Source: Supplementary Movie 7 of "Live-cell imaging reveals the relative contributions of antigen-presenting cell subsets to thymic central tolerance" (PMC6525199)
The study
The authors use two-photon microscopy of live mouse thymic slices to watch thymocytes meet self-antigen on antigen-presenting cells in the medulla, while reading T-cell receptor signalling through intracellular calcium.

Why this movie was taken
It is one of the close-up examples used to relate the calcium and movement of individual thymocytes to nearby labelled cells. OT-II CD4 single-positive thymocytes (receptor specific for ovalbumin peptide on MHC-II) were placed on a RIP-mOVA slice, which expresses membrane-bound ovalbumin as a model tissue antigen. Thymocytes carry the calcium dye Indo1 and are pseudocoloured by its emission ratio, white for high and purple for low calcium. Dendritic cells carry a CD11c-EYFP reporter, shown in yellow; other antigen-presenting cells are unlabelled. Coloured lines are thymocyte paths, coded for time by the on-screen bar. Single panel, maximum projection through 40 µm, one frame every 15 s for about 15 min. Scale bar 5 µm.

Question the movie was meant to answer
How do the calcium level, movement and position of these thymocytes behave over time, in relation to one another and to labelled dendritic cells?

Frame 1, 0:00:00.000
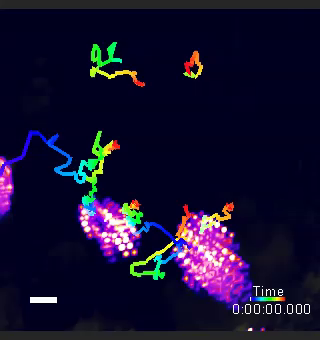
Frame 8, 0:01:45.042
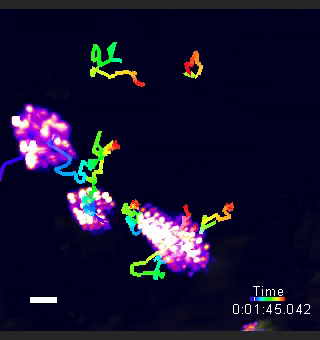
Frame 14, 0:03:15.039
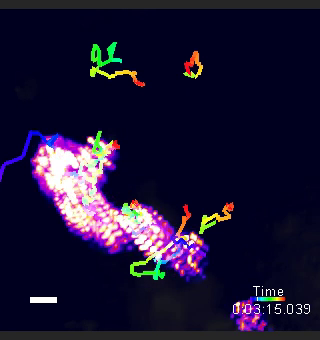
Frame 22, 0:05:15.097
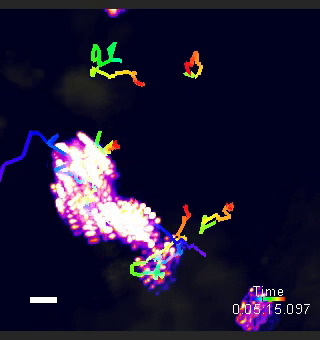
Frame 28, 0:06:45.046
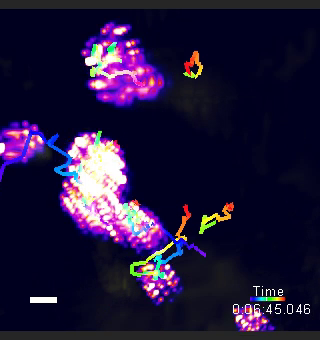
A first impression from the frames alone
A site left by the first thymocytes is reoccupied minutes later by signalling thymocytes, including one that appears to return. Seen: the right group sits here at the start and its high Indo1 ratios dominate from about 0:45-1:30. It moves away and the spot is largely empty until about 9:30. A new thymocyte with many high-ratio spots appears there at 9:45 and stays to the end. The lower cell's drawn path loops away and crosses back over its own early track to the same place, where a broad calcium rise is seen from 11:15. Inference: a fixed local feature (an unlabelled antigen-presenting cell, an adhesive niche or a chemokine source) outlasts individual visits, so the same spot captures cells serially. The notes describe the second group but do not link it to the starting site. Chance reuse of a migration channel in dense tissue is a strong alternative.

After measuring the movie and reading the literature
Signalling thymocytes come back near a vacated spot
In one movie, a patch of thymus left by calcium-high thymocytes fills again minutes later and one cell crosses back over its own path, but the cells move on and nearby unused patches fill almost as often, so a special capturing site is not shown.

First, the tests that the claim needs and does not have. The matched control (OT-II cells on an ovalbumin-free slice) is not among the movies, 3D tracks are not available, and no stain identifies an APC. The one test of site preference that could be run gave little: vacated area refills at 0.36, nearby never-used area at 0.33; with a larger disc, 0.35 against 0.23. This is one site in one movie.

Autoreactive thymocytes that meet antigen slow, raise calcium and may cluster on a presenting cell. The reader saw a spot in such a cluster emptied and later refilled, and proposed that the spot itself captures cells.

The emptying and refilling are real in projection. Occupancy at the upper edge of the starting site is 98-63% at first, zero in all of frames 16-39, and at least 70% in 9 of 11 of frames 40-50. One of the two late occupants loops out and recrosses its own early path within about 1 µm. The movie is a perspective rendering, so voxel-dot spacing reports depth: 8.41 px early and 8.43 px late at the same place, against about 20 px for a nearer cell. Depths are similar within one or two sections.

The rest of the description weakens. The start centre is more than half filled in only 6 of the last 21 frames and is empty at the end. The newcomer sits 6-10 µm from the first group's start; the returning cell moves on another 6 µm. Its displayed signal rises after return but was as high in frames 16-17 away from the site. The newcomer does not visibly walk in: between frames 39 and 40 it and a second cell appear and the chain's end vanishes, without a large shift of a nearby DC. A depth or mask change probably contributes (inference). The published trace of an arrowed member runs the full 15 minutes with a jump near 600 s, leaving the newcomer's identity uncertain.

Elsewhere, refilled patches number 13 of 80 in OT-I RIP-mOVA, 10 of 68 in OT-I wild type and 23 of 58 in peptide-loaded OT-II (small disc). The last favours reuse with abundant antigen, but that slice is crowded with bright DCs.

The best reading is ordinary: signalling thymocytes shuffle in a loose ring, so its edge is reused. The source paper shows this ring around a dark region without a visible APC and infers an unlabelled, efficient presenter. Confined medullary wandering with serial contacts is known, as summarised in PMC3660248. A persistent capturing site is untested, not excluded.

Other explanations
1. A fixed unlabelled APC or niche at exactly this spot captures cells serially. For: matched depth, 1 self-crossing, signal higher after return; Movie 8 reuse 0.09-0.10 against 0.024-0.028. Against: near-chance refill here, occupants leave, equally high signal away from the spot, patch reuse in OT-I slices similar with and without ovalbumin at the small disc (13 of 80 vs 10 of 68), n = 1 site. About 12%.
2. Newcomer is a display or tracking event (masked surface, depth entry, or a cell already in the chain). For: chain end lost and two cells gained in one frame; the Fig. 1j trace of the arrowed cell runs 0-900 s with a velocity peak and a jump in DC distance near 600 s, though part of the arrowed aggregate's place was empty before 9:45; aggregated cells were separated by hand. Against: a chain cell would have to move about 12 µm in 15 s; the arrow may mean the adjacent lower cell, whose track is continuous. About 15% as main cause.
3. Reuse of a migration channel. For: generic in dense tissue. Against: newcomer does not follow the old track. About 8%.

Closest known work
Nearest opened: PMC6525199 (source): same aggregate, same unlabelled-APC inference; no analysis of vacating and refilling. PMC3660248 (opened, passages): says that in Le Borgne et al. 2009 autoreactive medullary thymocytes stayed motile in confinement zones with serial contacts to several DCs; same local wandering of a self-reactive cell, differs in not concerning one spot refilled by different cells. PMC2793676 (Le Borgne 2009): tried, not in the open collection. PMC4528182: opened by keyword, no match. PMC10325719: search opening only. Left as new: one descriptive instance of refilling and return, without a shown cause.

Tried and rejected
Different depth for the two visits: not supported. Gross sideways drift at frame 40: not seen in the DC spot; phase correlation of the haze was noise. Absolute camera distance: vanishing point poorly constrained, only relative values used. Hue to time: offset at the violet end, so earliest times are approximate. Cross-movie reuse test: crude, since cells over bright DCs segment poorly and slow flickering cells count as reuse. Searches for serial revisits gave no direct match. Could not be run: 3D dwell maps, randomised-track test, OT-II on ovalbumin-free slice, staining for the APC.

